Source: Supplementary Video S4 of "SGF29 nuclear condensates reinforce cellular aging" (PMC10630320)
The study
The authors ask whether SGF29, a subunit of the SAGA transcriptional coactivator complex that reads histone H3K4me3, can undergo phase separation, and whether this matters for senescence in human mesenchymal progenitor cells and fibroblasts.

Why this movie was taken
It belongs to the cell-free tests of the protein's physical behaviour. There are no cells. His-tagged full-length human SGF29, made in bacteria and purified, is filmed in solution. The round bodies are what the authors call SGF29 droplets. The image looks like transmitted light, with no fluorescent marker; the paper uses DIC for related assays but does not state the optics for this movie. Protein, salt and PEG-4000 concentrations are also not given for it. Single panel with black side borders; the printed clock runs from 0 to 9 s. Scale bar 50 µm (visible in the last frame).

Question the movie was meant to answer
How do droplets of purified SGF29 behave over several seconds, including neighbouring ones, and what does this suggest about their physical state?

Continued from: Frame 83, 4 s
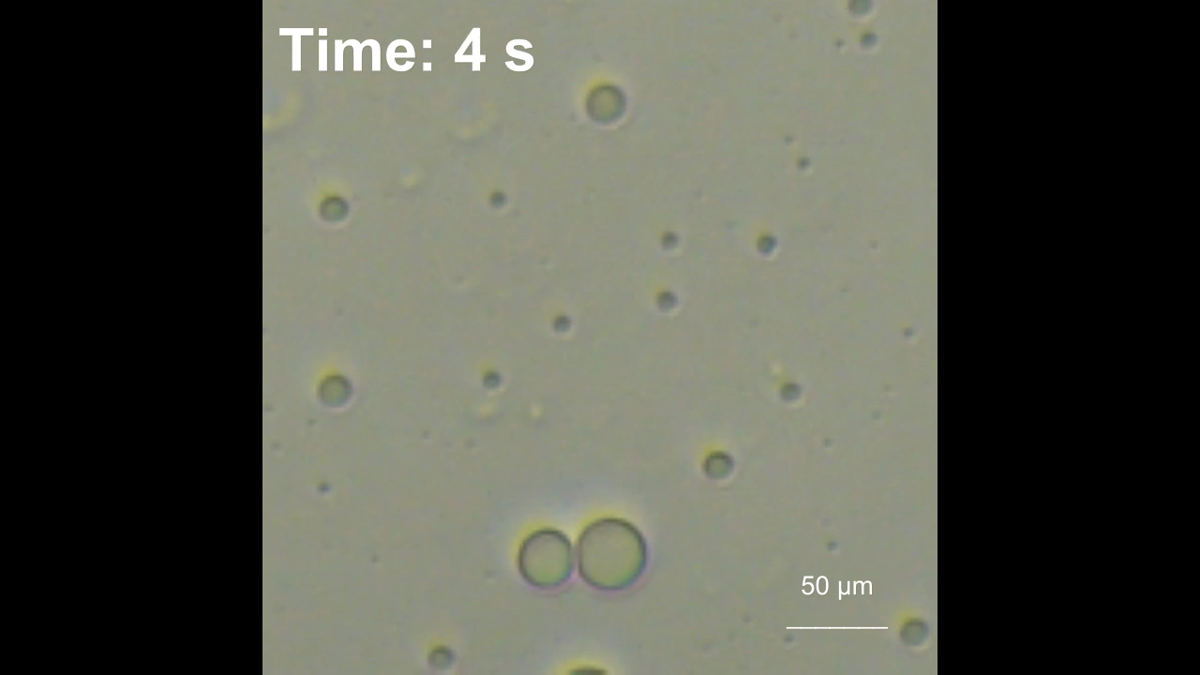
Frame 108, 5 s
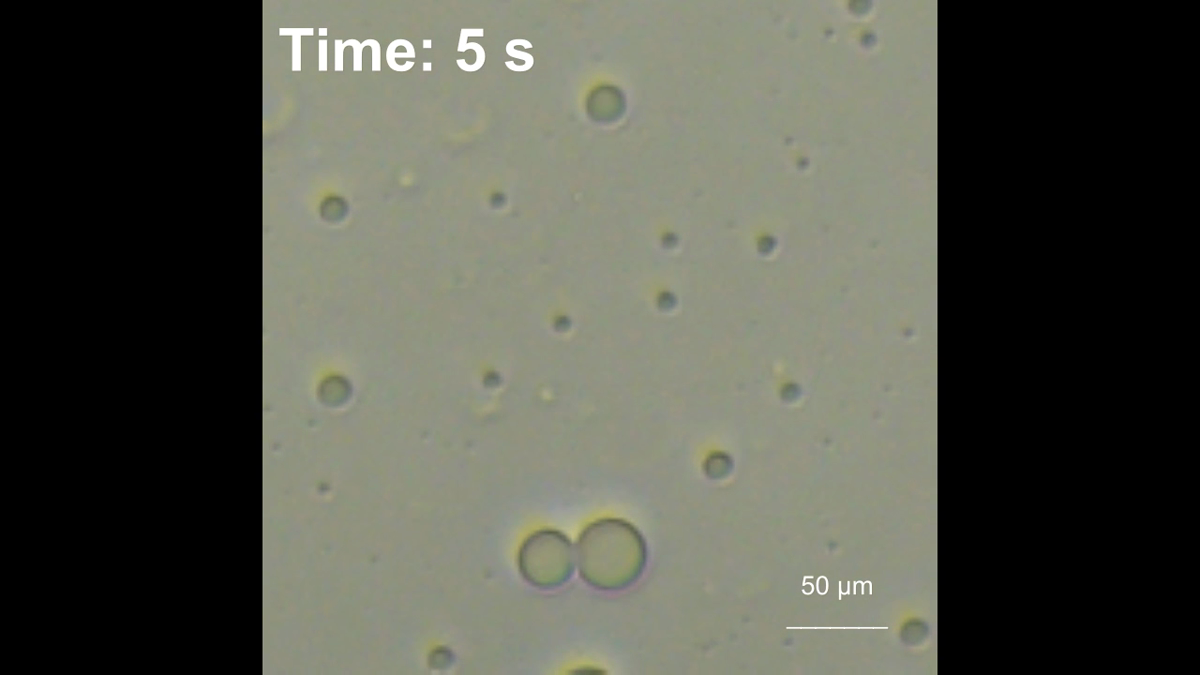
The two large SGF29 droplets may be making their first contact. They have drawn together by well under a micrometre, and the dark rims on their facing sides have faded into a nearly uniform grey zone, where a paler gap between two dark edges could be seen before. A film of dilute solution thinning before rupture would look like this, because two surfaces that nearly meet bend light less, but the change is near the limit of resolution. No widened neck is visible and both droplets keep their round profiles, so this is not yet fusion.

Loose, out-of-focus bodies drift by roughly 2 to 10 µm in differing directions, while the in-focus droplets stay put. This again fits uneven flow away from the glass. The droplet formed from the small pair remains single and round.

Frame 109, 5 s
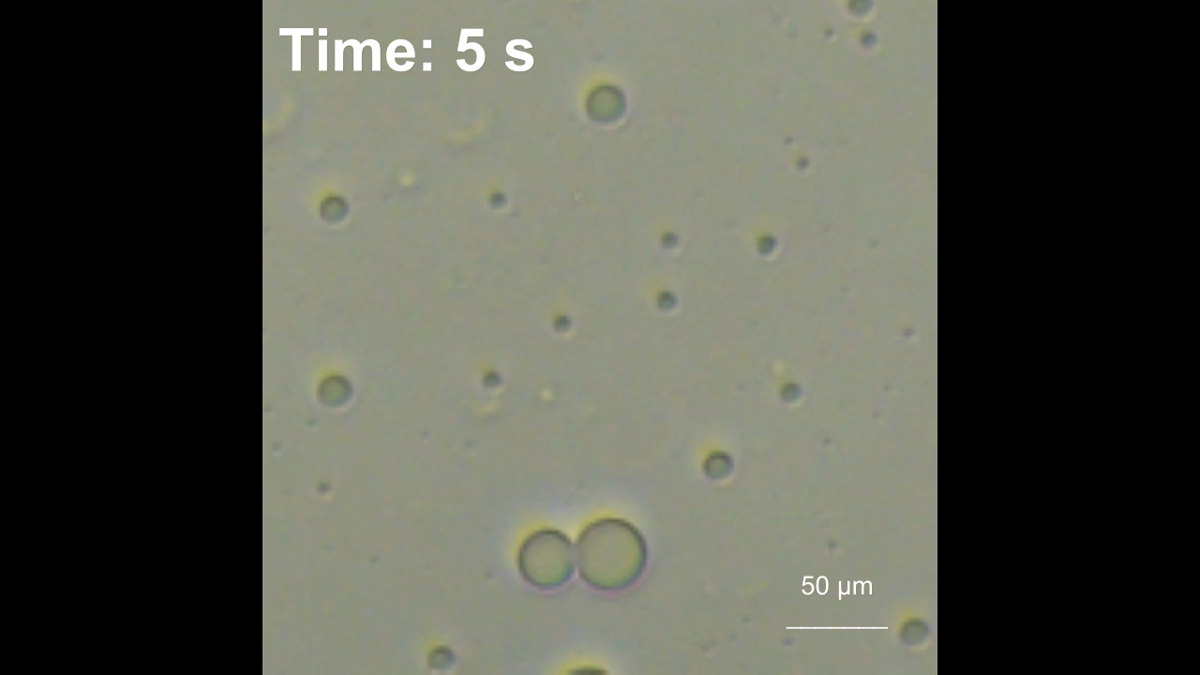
The SGF29 droplets do not visibly change: the two large neighbours are still rim to rim without a neck, and even the loose, drifting bodies hold exactly the same positions. Because those bodies moved by micrometres between earlier clock seconds, their complete stillness here most likely means that the same picture is being shown again. The interval therefore says nothing about whether the film between the large droplets is still thinning, or about how viscous the protein is.

The next refreshed picture should be more telling. If the surfaces have truly met and the protein is liquid, a neck should open and widen; a persistent boundary would favour a stable film, pinning to the glass or a height difference, or a stiffer dense phase.

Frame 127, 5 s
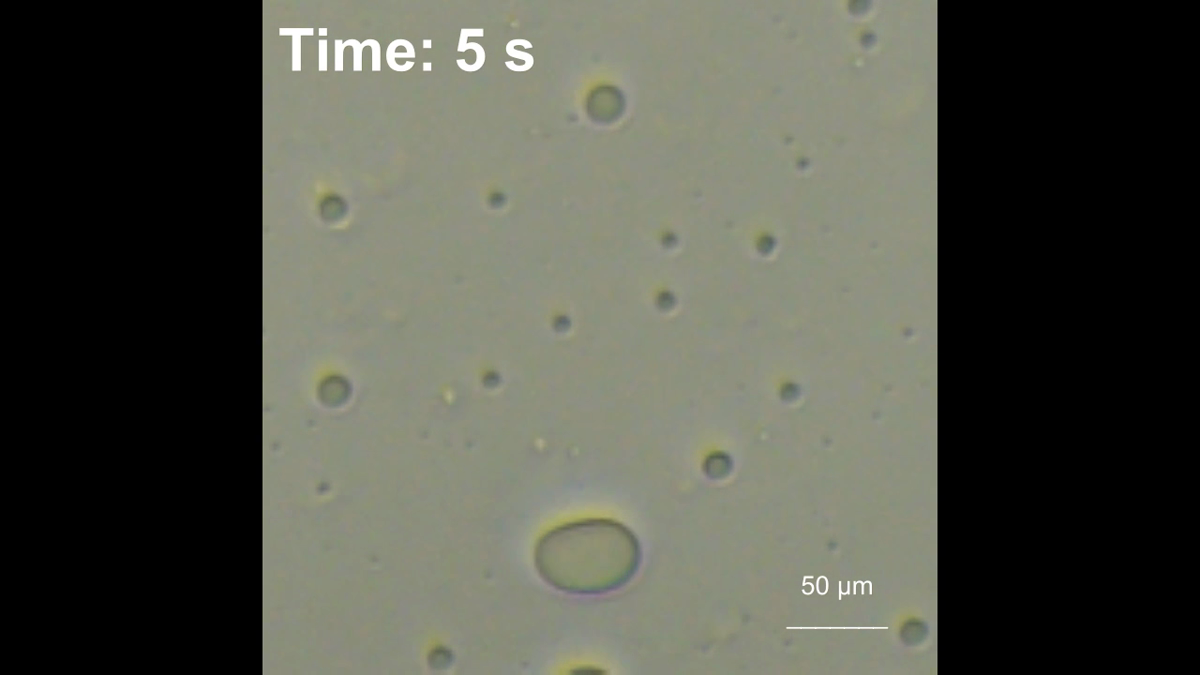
The two large SGF29 droplets have fused into one smooth oval, with no boundary or notch left between them. The film of dilute solution evidently ruptured, and surface tension then drove the protein through a widening neck, which opened and filled between two successive pictures, so within about a second. The pair spanned about 64 µm; the merged body is about 53 by 38 µm, still egg-shaped and so probably still relaxing. Its far end on the smaller droplet's side has drawn in most, by about 8 µm against 2 to 3 µm at the other end. If it is round in cross-section, its volume matches the two parents within a few per cent.

SGF29 molecules must have rearranged across a body tens of micrometres wide in that time, which a set gel could not do. This is the clearest evidence for a liquid dense phase, and makes the earlier small-pair fusion more credible. The speed is not unusual: fusion times of four other condensates (PMC8514506), scaled to this size, would run from about 0.2 to 10 s. The seconds-long wait before merging was therefore probably film drainage, or the last small difference in height being lost, rather than stiffness inside the droplets. In-focus neighbours stay put, so flow did not simply sweep one droplet away.

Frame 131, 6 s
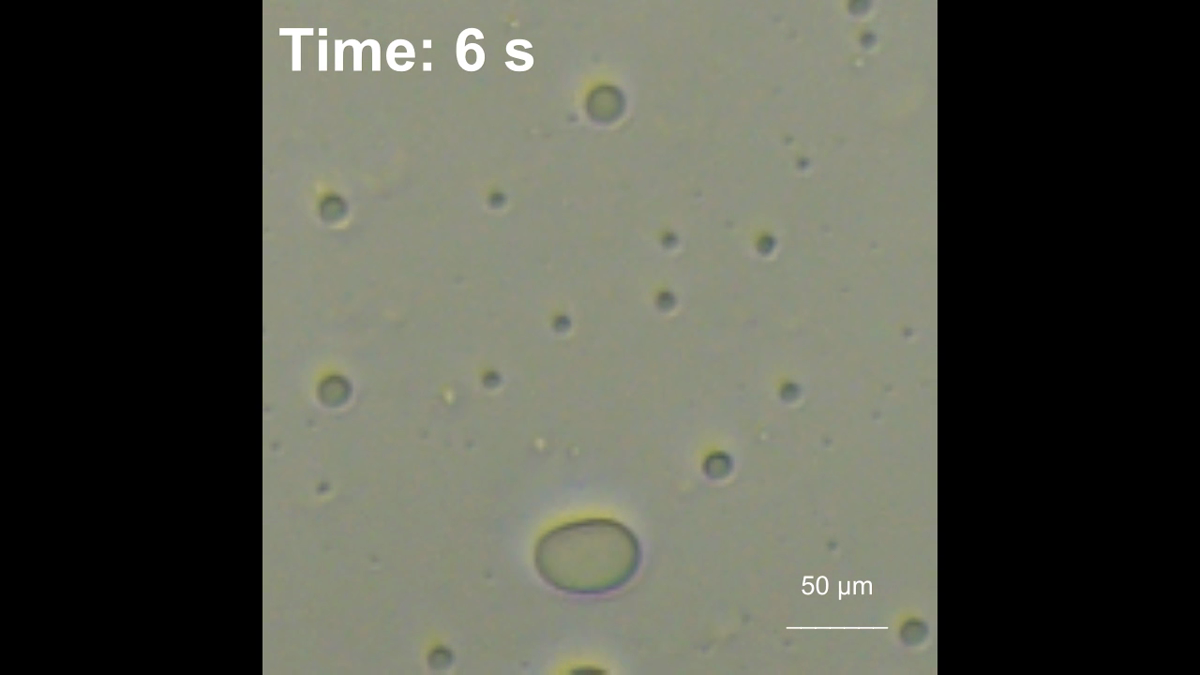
The fused SGF29 droplet shows no further relaxation: it remains an egg-shaped body of about 53 by 38 µm. The loose, out-of-focus bodies, which drifted by micrometres between earlier pictures, also hold exactly the same positions, so the same picture is still being shown although the clock has advanced. The stillness therefore does not mean that rounding has stalled or that the protein has stiffened.

The next new picture should test how fluid the dense phase is. A free liquid droplet should keep shortening along its long axis toward a circular outline, at a pace set by internal viscosity against surface tension and slower for larger bodies. An oval that persists across new pictures would instead suggest pinning to the glass, or a more viscous or partly elastic interior. The fusion already seen still supports a liquid state, but no relaxation rate can be read here.

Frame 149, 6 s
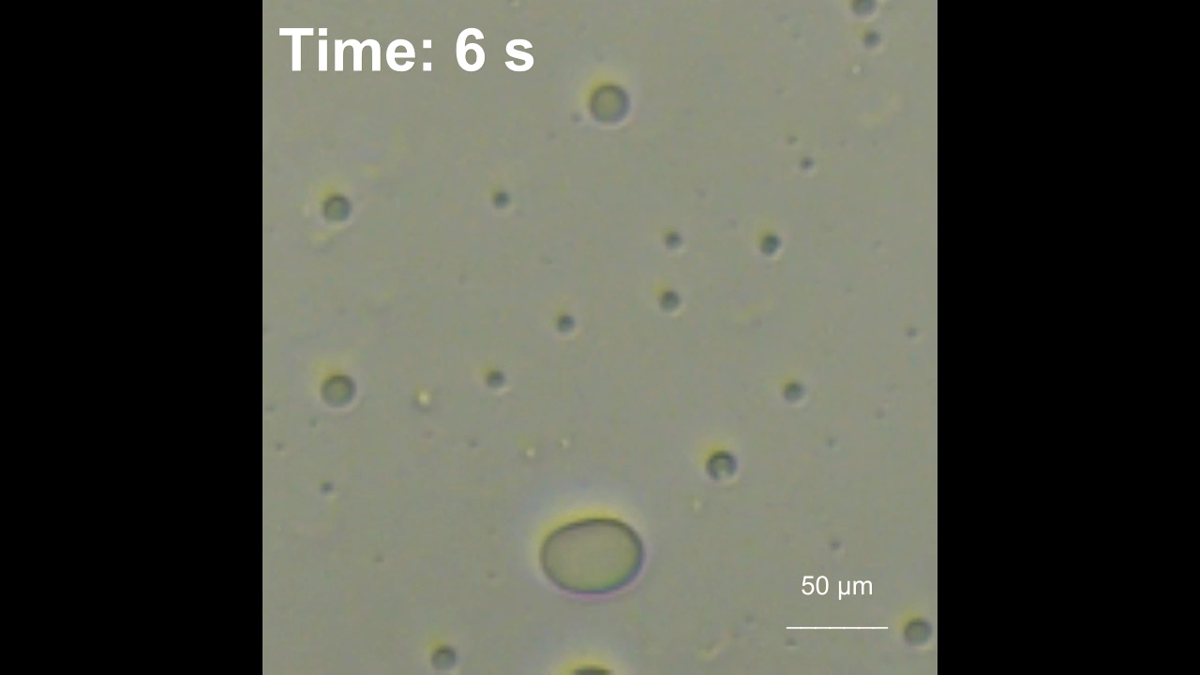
The fused SGF29 droplet is still rounding, but now very slowly. This is a new picture, because the loose, out-of-focus bodies have drifted about 7 to 15 µm relative to the in-focus droplets. Yet the merged body has shortened by only about 1.5 µm and widened by about half a micrometre, to roughly 52 by 38 µm, a small but real change. The same pair lost about 11 µm of length in the previous picture interval, so most of the shape change so far came early. Its volume, taken as round in cross-section, stays the same, so protein is being redistributed inside it.

Some slowing is expected, since capillary driving weakens as curvature evens out. But the outline is still clearly oval, so something may resist the rounding. Adhesion to the glass is one guess: it would pin the droplet's edge, and the in-focus neighbours also stay put while flow carries loose bodies past. A viscous or partly elastic interior could also contribute, and the real time between pictures may vary. The rapid merging still argues for a liquid, but this late pace cannot be converted into a viscosity.

A small pale body now overlaps the lower edge of a droplet about 15 µm wide, possibly at another height, so it does not show contact.

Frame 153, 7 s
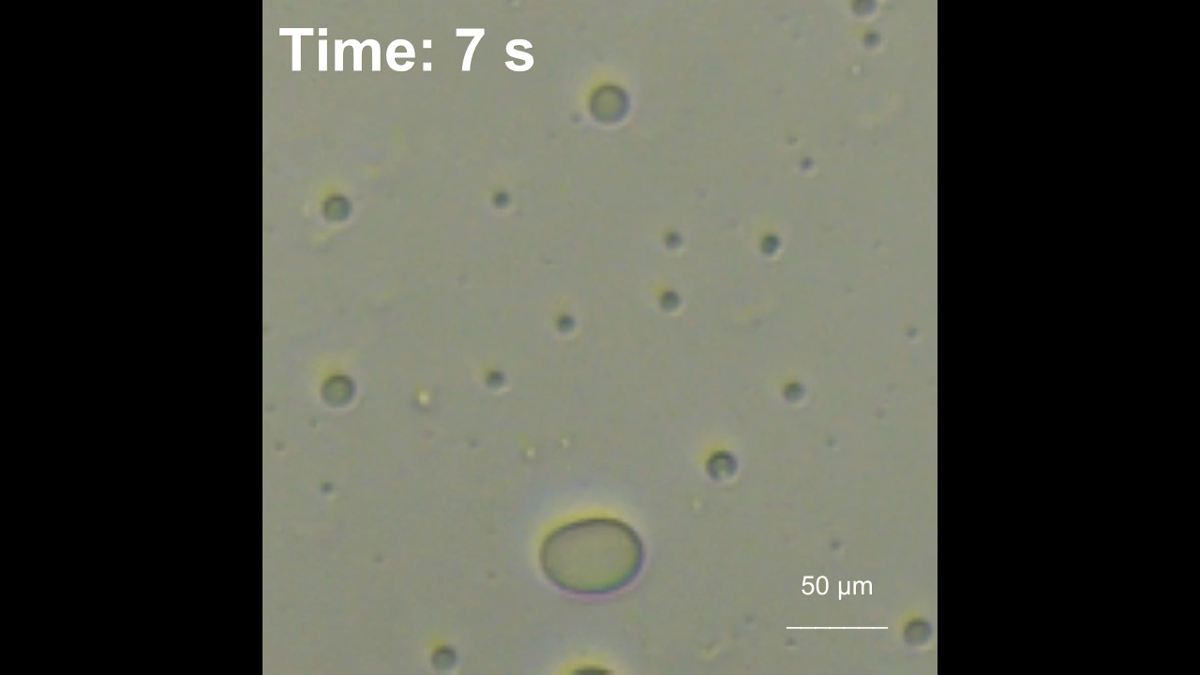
The fused SGF29 droplet shows no further rounding and remains an oval of about 52 by 38 µm, but this interval cannot show whether relaxation has stopped. Even the faint, loose bodies, which flow carried by about 7 to 15 µm between the last two distinct pictures, hold their exact places, so the same picture is still on screen although the clock has advanced.

The evidence therefore stands where it was: rapid merging argues for a liquid dense phase, while the cause of the slow rounding, perhaps adhesion to the glass, is unsettled. In the next new picture, further shortening would mean that surface tension is still moving protein inside the droplet. An unchanged oval among drifting loose bodies would favour a pinned edge or a partly elastic interior.

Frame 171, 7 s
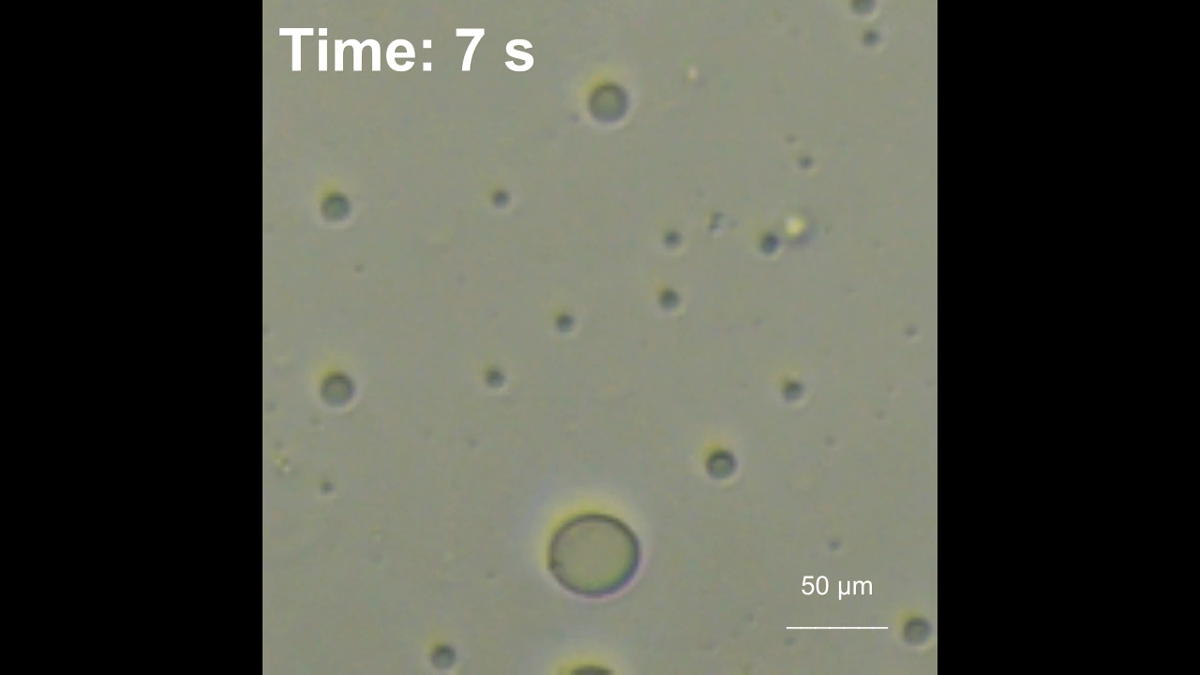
The fused SGF29 droplet has resumed rounding. It has shortened from about 52 to 46 µm and widened from about 38 to 41 µm, so its length-to-width ratio falls from roughly 1.37 to 1.11. Its projected area shrinks by about 5%, which is close to what a body of constant volume and round cross-section must do as it becomes more spherical. Surface tension is therefore redistributing protein already inside the droplet rather than adding more, and the droplet is probably not a flat pancake spread on the glass. The end on the former smaller droplet's side retracts most, while in-focus neighbours hold their places.

Simple viscous relaxation should slow steadily, yet this droplet went fast, nearly stalled, then sped up. An edge that stuck to the glass and then slipped free could do this. Uneven real time between pictures is another explanation: the loose bodies have been rearranged too much to match, so more time may have passed, or the flow may be stronger. I therefore cannot give a rate. Lasting pinning or elastic resistance now looks less likely, and the liquid reading is stronger.

A tiny dark body has appeared at the retracting edge, perhaps a small droplet or particle touching or overlapping it.

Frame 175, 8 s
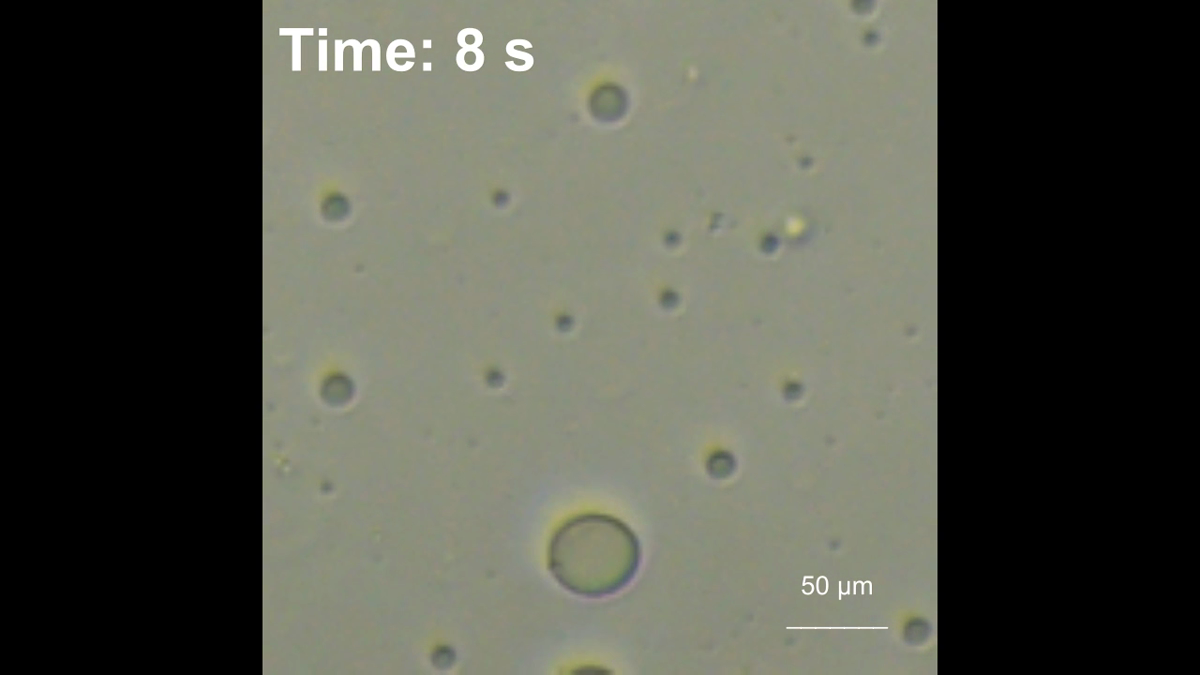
The fused SGF29 droplet shows no further rounding, staying at about 46 by 41 µm, but this interval does not show that relaxation has ended. The loose, out-of-focus bodies also hold their exact places, so the same picture is still on screen although the clock has advanced. The tiny body at the droplet's edge is likewise unchanged, so whether it is being absorbed, stuck there or only overlapping cannot be told.

The droplet's size does offer one clue. Spheres as wide as the two parents just before fusion, about 36 and 29 to 30 µm, would combine into one roughly 42 µm across. The present oval, if round in cross-section, holds the volume of a sphere 42 to 43 µm wide, so the two agree within measurement error. The droplet therefore need not be flattened against the glass, and it has neither visibly lost nor gained protein. If it is free to relax, a new picture should show its length and width converging further; a lasting slight oval would instead suggest adhesion or residual stiffness.

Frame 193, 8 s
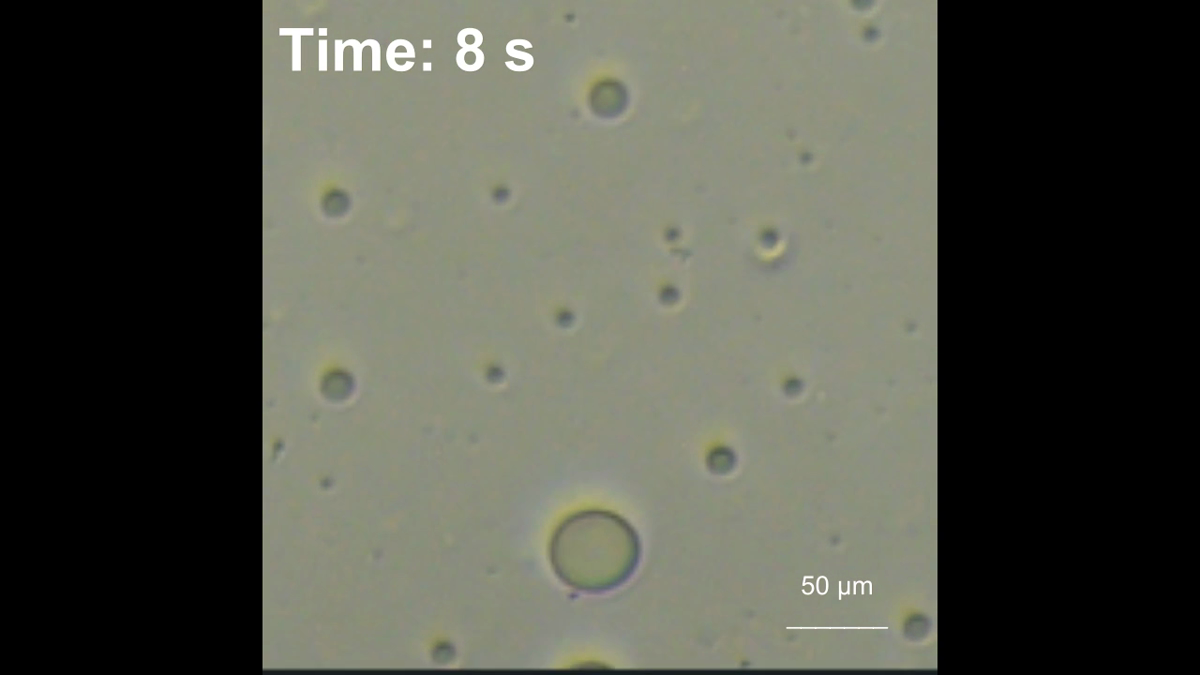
The fused SGF29 droplet has almost finished rounding: at about 45 by 41 µm it is only about half a micrometre shorter than before, which is close to the measurement limit. This is a new picture, because loose bodies have drifted roughly 17 to 25 µm past in-focus droplets that stay put. Little change is expected this near a circle, where surface tension has almost no curvature difference left to drive flow. The slight remaining oval could be late relaxation or weak pinning to the glass, so it adds little against a liquid state.

The tiny body has left its place on the droplet's edge, and a similar one now sits just outside another part of the rim, about 19 µm away. If it is the same body, flow carried it past or around the droplet without absorption; its identity is uncertain, since other loose bodies drifted in a different direction. An out-of-focus body now overlaps a small in-focus droplet, probably at a different height, so this is not evidence of contact or fusion.

